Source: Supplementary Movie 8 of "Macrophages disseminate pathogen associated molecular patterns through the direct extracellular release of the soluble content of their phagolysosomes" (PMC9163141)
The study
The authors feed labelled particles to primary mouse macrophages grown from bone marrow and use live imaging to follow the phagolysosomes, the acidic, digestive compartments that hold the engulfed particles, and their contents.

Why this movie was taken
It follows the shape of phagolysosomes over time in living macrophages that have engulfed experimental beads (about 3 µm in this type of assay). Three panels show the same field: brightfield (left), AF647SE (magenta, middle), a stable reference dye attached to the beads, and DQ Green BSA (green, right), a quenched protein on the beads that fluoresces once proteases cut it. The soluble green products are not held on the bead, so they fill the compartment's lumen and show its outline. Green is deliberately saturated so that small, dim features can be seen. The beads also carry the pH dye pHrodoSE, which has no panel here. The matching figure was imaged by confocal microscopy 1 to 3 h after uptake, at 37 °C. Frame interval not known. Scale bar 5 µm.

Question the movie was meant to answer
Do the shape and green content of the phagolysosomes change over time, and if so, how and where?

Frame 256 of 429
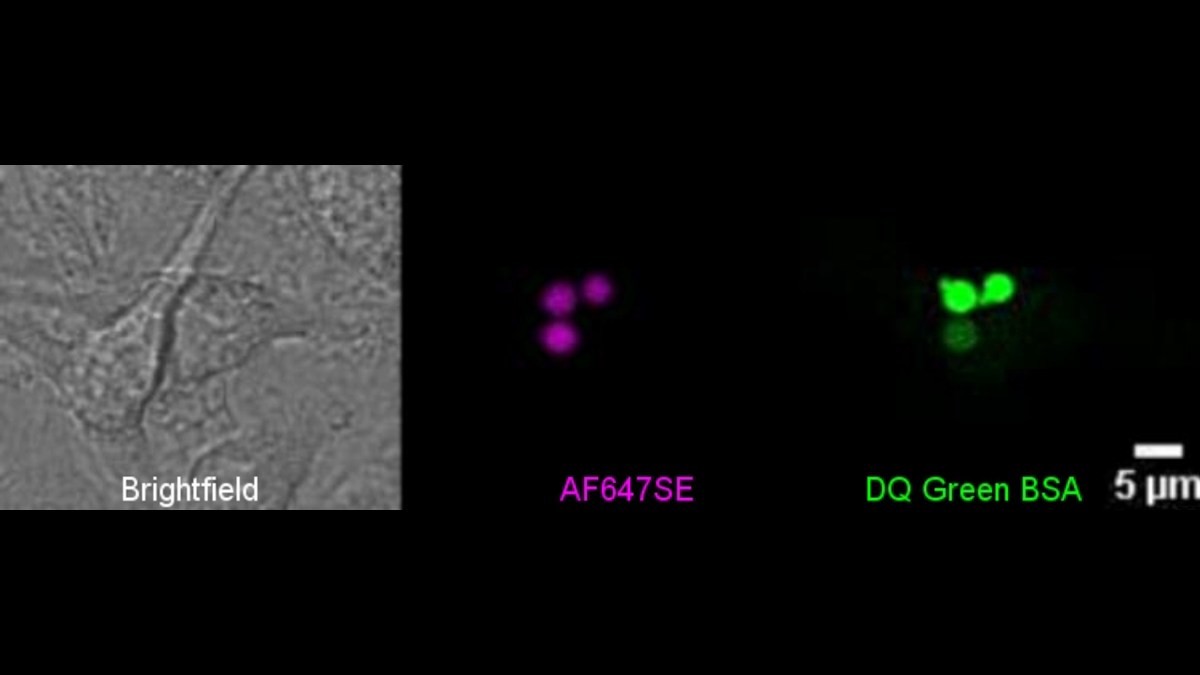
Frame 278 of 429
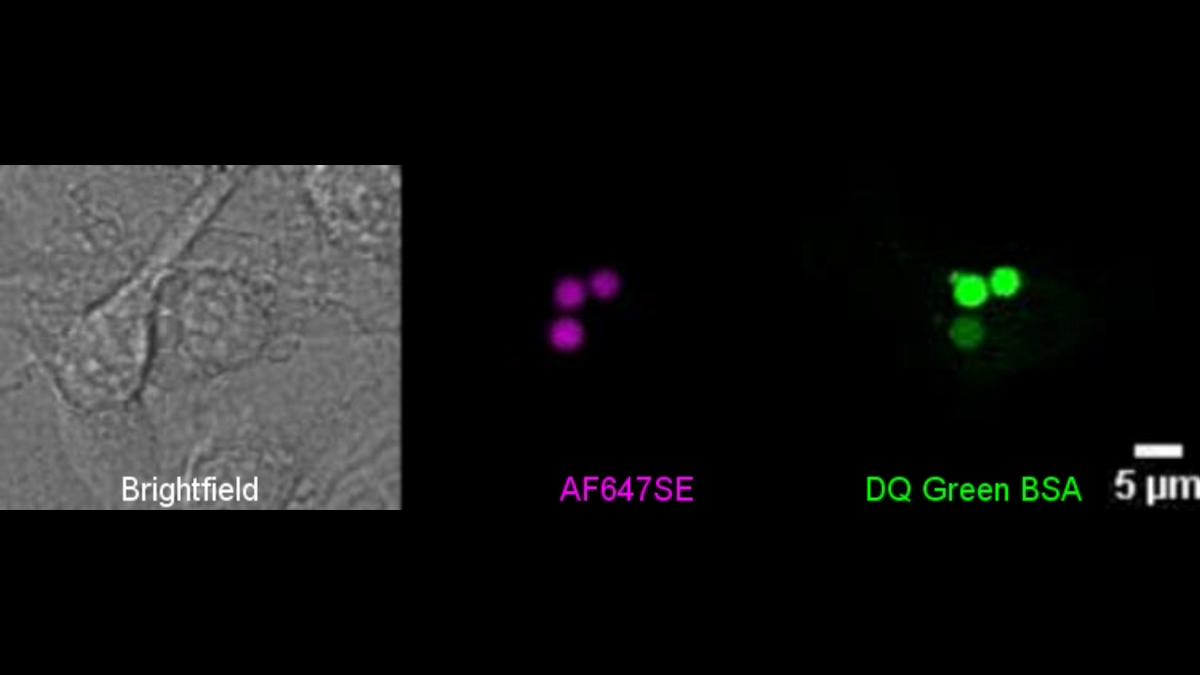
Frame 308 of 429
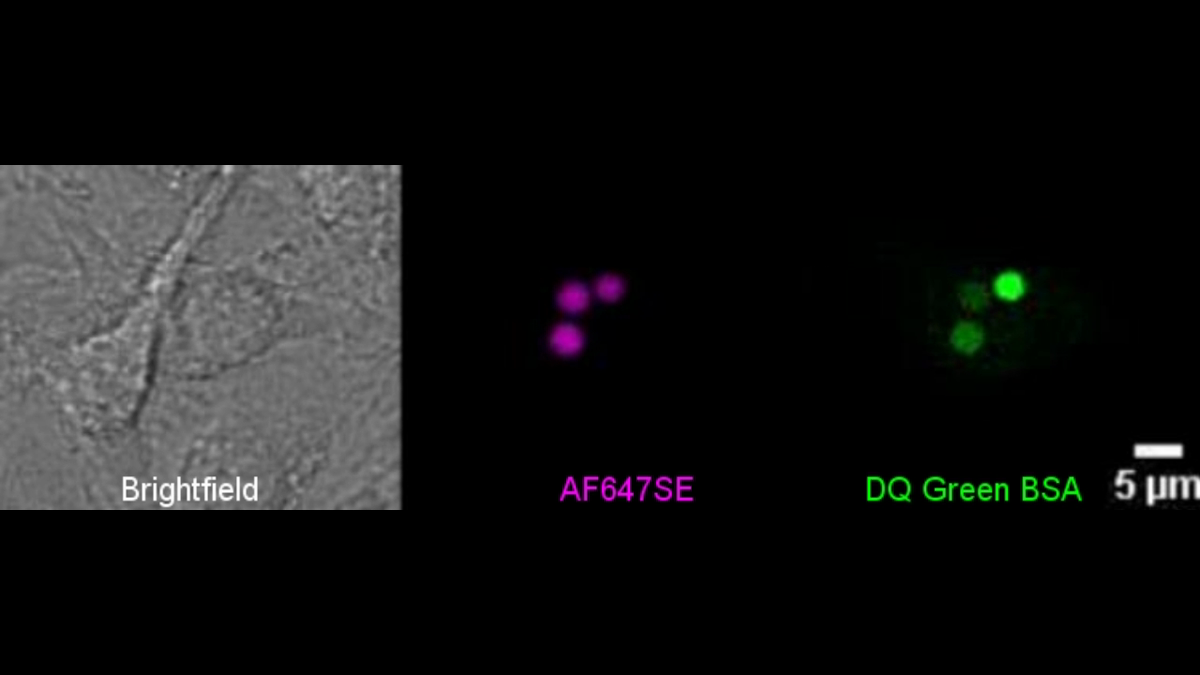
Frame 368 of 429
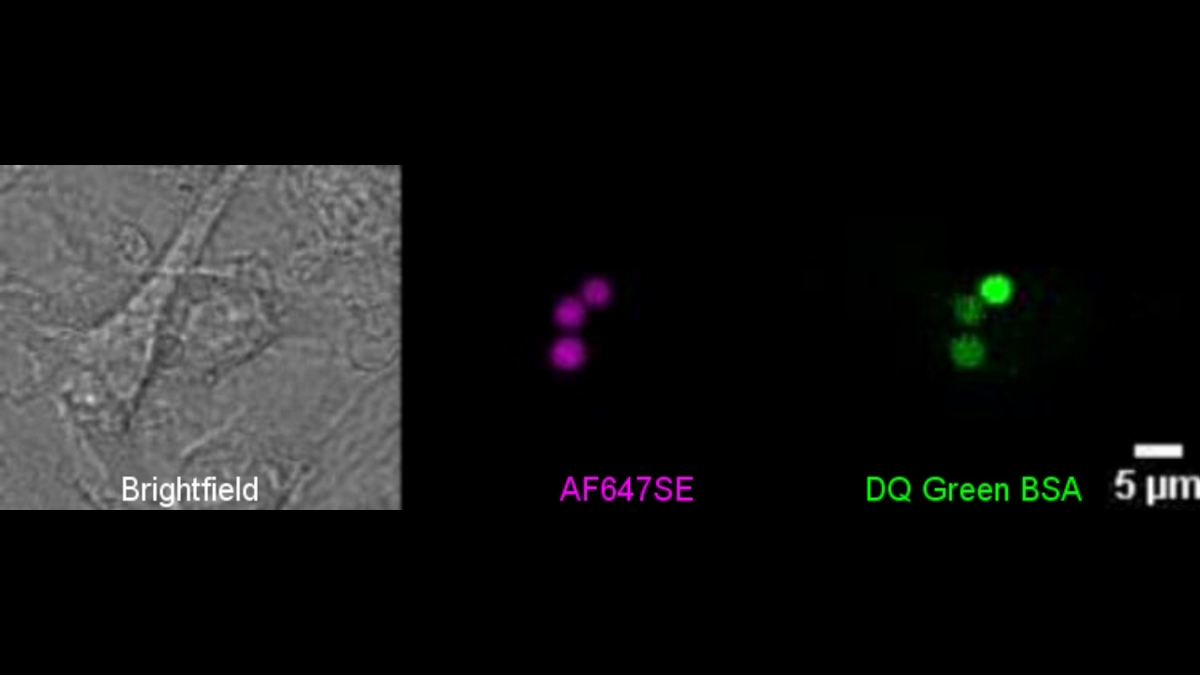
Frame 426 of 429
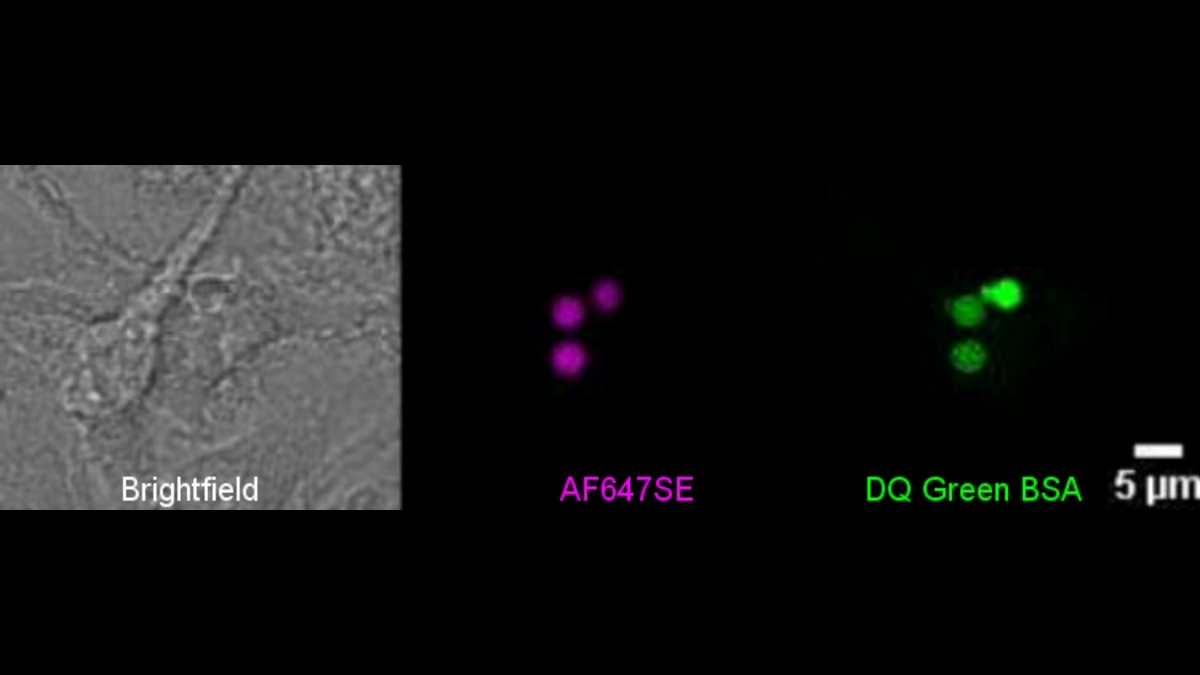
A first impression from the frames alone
A bud seems to return at the same site where the knob stood before emptying. The frames show a knob at nearly the same place on the outer bead at 245-278. Only a faint smear remains there at 293, and nothing is clear at about 306-330. A weak DQ smudge without AF647SE then appears from about 383 and is visible at 415-428, in almost the same direction and at a similar distance as the old knob. It returns as the bead's own DQ signal recovers. Inference: the bud's membrane, or a fixed sorting or motor-attachment site, may outlast the loss of product and become visible again as new soluble product fills a resealed lumen. If so, emptying does not destroy the tubulation site. A passing vesicle on the same track could look similar.

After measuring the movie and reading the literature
Digestive compartment buds again on the same side
In one movie, one of two digestive compartments that lost their soluble contents later showed a faint bud on the side where its earlier bud had stood, but it had already lost and regained a bud on that side before emptying, so nothing shows that the old bud itself survived.

When a macrophage phagolysosome opens to the outside it loses its soluble digestion products and then digests again; the source paper reports this and a bleb that precedes it. The question is whether the bleb comes back, and whether it is the same one.

What is seen: in 1 of 2 emptied phagolysosomes of this movie, a bud appears again on the earlier side. The file holds 58 distinct images. On bead B the knob stands at 140±8° (u29-u38), fades at frame 293 and is undetectable in frames 301-367. From frame 383 a weak green protrusion is present in all seven remaining images, 18 grey levels above control on average (null SD 3.9), at 150±7° and the same 2.2 µm from the bead centre, without reference dye. An unguided search finds the same side in 7 of 7 images, though only 5 of 7 exceed every control image of the other emptied bead. The signal starts against the bead and shifts outward.

What is not shown: that the old bud survived. That needs a membrane marker followed through release, which this file lacks. Three results speak against it. The bud on this side had already weakened to near nothing by u27 and come back by u28 with no emptying. The other emptied bead, recovered to a similar range (18 images with core >100), shows no bud in its free sectors. And signal in u44-u48 is lower than a refilling bud of fixed size should give (1.9±1.7 against about 7), if the display is linear and the codec keeps faint signal.

What speaks against my own reading: the episodes drift from 123° through 140° to 150°, in the sense in which the neighbouring bead swings, so a cell-set direction is inference only. The neighbour's bulge at u54-u57 lies next to bead B. A vesicle arriving from out of plane cannot be excluded. A match within 15° would arise by chance about one time in five.

Movies 3 and 7 cannot test recurrence. Fig. 7a shows no bud at +10 min, earlier than the re-bud here if images are 2 min apart (inferred). Lysosome tubules that extend and retract repeatedly are known in another setting. This is a single, faint but real case of renewed budding after release; its cause is untested.

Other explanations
1. The old bud's membrane or site survives and becomes visible as product refills it (the reader's preferred idea): about 17%. For: same side and radius; bud and core rise together. Against: too little signal in u44-u48 (about 3 SE, model dependent); bead L does not do it; the same return occurred without emptying. Not excluded.

2. A separate DQ-positive vesicle docked there: about 15%. For: a free green dot is seen near B at u26-u33. Against: it stays for 7 images and none is seen approaching in the plane. Out-of-plane arrival is untested.

3. Codec or focus artefact, halo, or a tubule of bead R passing behind B: about 13%. For: only 13-24 grey levels in a compressed file; 2 of 7 images are within the range of bead L's controls; R's bulge is adjacent. Against: same angle in 7 of 7; visible as a discrete protrusion in u53-u57; starts at u49-u51, before R's clear bulge at u54.

Coincidence of angle bears on 'same site', not on whether the bud is real: the free arc is about 150°, so a ±15° match is expected about 1 time in 5 (inference). One event cannot establish a fixed site.

Bleaching does not explain a rising signal. Repeated frames cut the apparent 46 observations to 7.

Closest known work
NEAREST: PMC9163141 (source; passages and figures opened). Same: bud before release, emptying, refilling, repeated release. Left as new: one phagolysosome that shows a bud again after release, on the earlier side. The source says nothing on this that I found, and its model predicts dispersal of bud components.

PMC11188082 (preprint, LRRK2-driven lysosomal tubulation; passages opened). Same: tubules extend toward microtubule plus ends, away from the centrosome, and retract; transient and dynamic. Differs: damaged lysosomes, thin tubules, no emptying; no same-site statement found.

PMC7156633 (kinesin-1 and endosome tubule scission in dendritic cells; passages opened). Same: tubules whose detachment needs microtubules. Differs: early endosomes, no content release.

Seven searches (titles and abstracts only) returned no phagolysosome bud re-forming at one site after release.

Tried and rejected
Treating 429 frames as data: 58 are distinct.
Whole-arc peak picking: picks neighbours' halo in u42-u45; replaced by fixed sectors and by a neighbour-masked check.
A bud-survival test in u40-u43: expected signal is below noise; only u44-u48 informs.
Rise with bead recovery as proof of a shared lumen: mostly shared time trend (0.58 after detrending).
'One fixed angle in the cell': dropped; the angle drifts 123, 140, 150°.
Bead L's own pre-release bud: the blob lies between beads and cannot be assigned.
Synthetic-bud re-encoding to test codec loss: no encoder found, so codec loss of faint signal is untested.
Movie 3 as control: the measure gives large values from untracked neighbours before and after, so it is not used.

